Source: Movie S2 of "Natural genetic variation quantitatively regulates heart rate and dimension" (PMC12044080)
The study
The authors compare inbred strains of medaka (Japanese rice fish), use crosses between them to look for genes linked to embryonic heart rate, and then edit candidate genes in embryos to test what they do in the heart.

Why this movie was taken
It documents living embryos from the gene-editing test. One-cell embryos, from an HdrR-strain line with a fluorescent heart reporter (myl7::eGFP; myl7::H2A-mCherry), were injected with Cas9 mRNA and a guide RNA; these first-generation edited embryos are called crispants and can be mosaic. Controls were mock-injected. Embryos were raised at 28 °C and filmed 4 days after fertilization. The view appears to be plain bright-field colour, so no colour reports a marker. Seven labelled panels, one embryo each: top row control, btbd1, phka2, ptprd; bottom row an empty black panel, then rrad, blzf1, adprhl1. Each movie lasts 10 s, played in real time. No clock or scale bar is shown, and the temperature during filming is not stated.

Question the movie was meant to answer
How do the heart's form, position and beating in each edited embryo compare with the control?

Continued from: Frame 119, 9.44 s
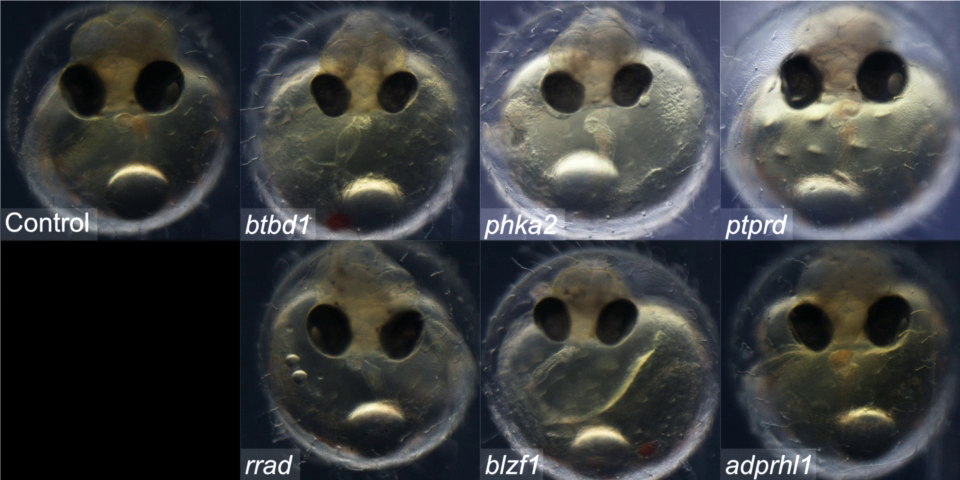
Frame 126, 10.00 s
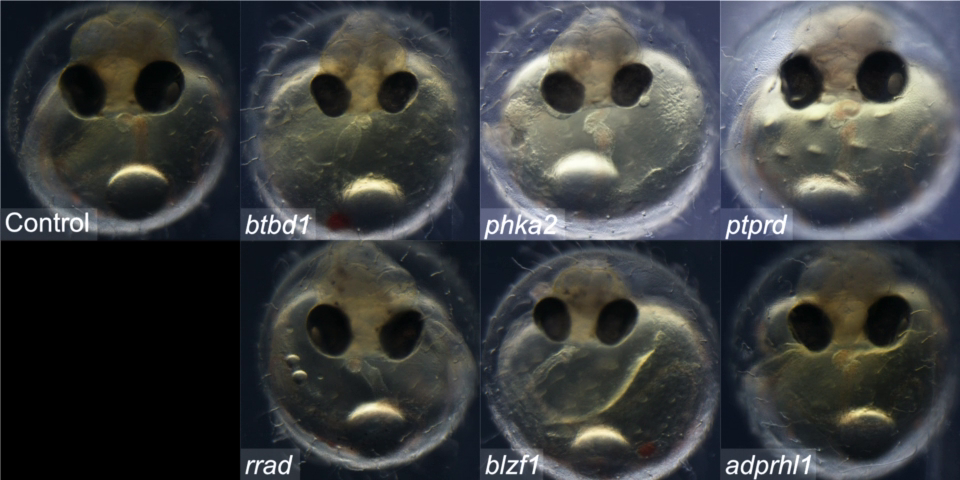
The movie ends with the control heart completing another orderly beat. Blood passes from the probable atrium into the ventricle, which is full at 9.60 s, and by 10.00 s the ventricle is a pale pouch with blood gathering behind it. Thirteen cycles average about 0.68 s, or 88 beats per minute, with one ventricular filling per atrial beat. Ptprd fills and empties in the same order at about 0.53 s.

The phka2 atrium fills the ventricle near 9.52-9.60 s, the ventricle pales after about 9.8 s, and the atrium is loaded again at 10.00 s. Nine ventricular intervals average about 0.98 s and atrial intervals about 0.49 s, so this is a stable 2:1 AV block with a pacemaker running near 120 per minute.

The adprhl1 ventricle stays full through an atrial squeeze at 9.60-9.68 s and ejects only by about 9.9 s. Over the movie its atrium has beaten about every 0.6 s but its ventricle only seven times, at 1.2-1.9 s intervals.

Btbd1's lower tube squeezes by 9.60 s as the upper segment rounds out, then refills; its 0.67 s cycle still carries almost no red cells. Rrad's knob tints at 9.52 and again at 10.00 s, about 0.53 s apart. Blzf1's strand squeezes near 9.6-9.8 s, ending a regular beat of about 0.66 s. With one possibly mosaic embryo each, these are leads, not gene functions.

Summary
An embryonic medaka heart works as chambers in series. A pacemaker at the venous end starts each beat, the atrium squeezes blood into the ventricle, and the ventricle ejects it while the atrium refills. Haemoglobin tint makes this visible. In the control, blood gathers in the probable atrium and crosses to the ventricle (8.00-8.16 s), repeating every 0.68 s, about 88 beats per minute, with one ventricular filling per atrial beat. Ptprd and rrad kept the same 1:1 order but faster, about every 0.53 s (113 per minute).

Two hearts lost that coupling. In phka2, stretched over the yolk, the atrium beat about every 0.49 s but the ventricle filled only every 0.98 s: squeezes such as those at 1.20 and 4.16 s found it contracted and pale, a stable 2:1 atrioventricular block. In adprhl1 the atrium beat about every 0.6 s, while the ventricle emptied only seven times at 1.2-1.9 s intervals, a mixed 2:1 to 3:1 pattern (for example 3.60 and 8.48 s unanswered). Btbd1 contracted in sequence (6.80-6.88 s) every 0.67 s around almost colourless fluid, while blood stayed pooled on the yolk. Blzf1's heart was a granular strand below one eye that swelled and narrowed every 0.66 s, at the control's pace, and blood kept moving in its yolk veins although one patch stayed put.

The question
For form and position, ptprd and adprhl1 resemble the control; phka2, btbd1 and rrad hearts are drawn out over the yolk, and blzf1's is an unlooped strand displaced to one side. For beating, phka2 and adprhl1 show ventricular beats missing relative to the atrium. Btbd1 and blzf1 match the control's rate, so their visible defects are in red-cell transport and heart shape. Rrad and ptprd beat faster than the control with regular 1:1 coupling. A companion movie marks this same adprhl1 recording as 2:1 AV and shows a different rrad crispant with 2:1 block, so one embryo does not capture each gene's range. Single, possibly mosaic embryos and unstated filming temperature mean rate differences cannot yet be assigned to genes.

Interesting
1. Phka2's slow pulse hides a fast atrium. Confidence in 2:1 block is high; its cause is open. Slow conduction through a stretched AV canal and slow ventricular recovery would look alike here. Voltage or calcium mapping of both chambers, and slowing the pacemaker by cooling to see whether 1:1 coupling returns, would help separate them. Medaka scn4ab crispants show similar block that persists in stable mutants (PMC8682894).

2. Adprhl1's block is visible in a compact, blood-filled heart, whereas the strongly stretched btbd1 and blzf1 hearts keep the control's pace. Rhythm and shape are therefore partly separable. In Xenopus, ventricles lacking Adprhl1 fail to grow and assemble myofibrils yet retain normal conduction (PMC4990356), so it is worth testing whether the missing adprhl1 beats here are electrical failure or weak contraction. After unanswered beats, blood streaks toward the yolk, probably partly backflow; tracked red cells would show its direction.

3. Btbd1 pumps with almost no red cells, and little movement shows in its yolk vessels, so blood is probably held back upstream by a vascular or inflow defect. Confidence in the separation is high, in its cause low. Vessel and red-cell reporters would locate the obstruction.

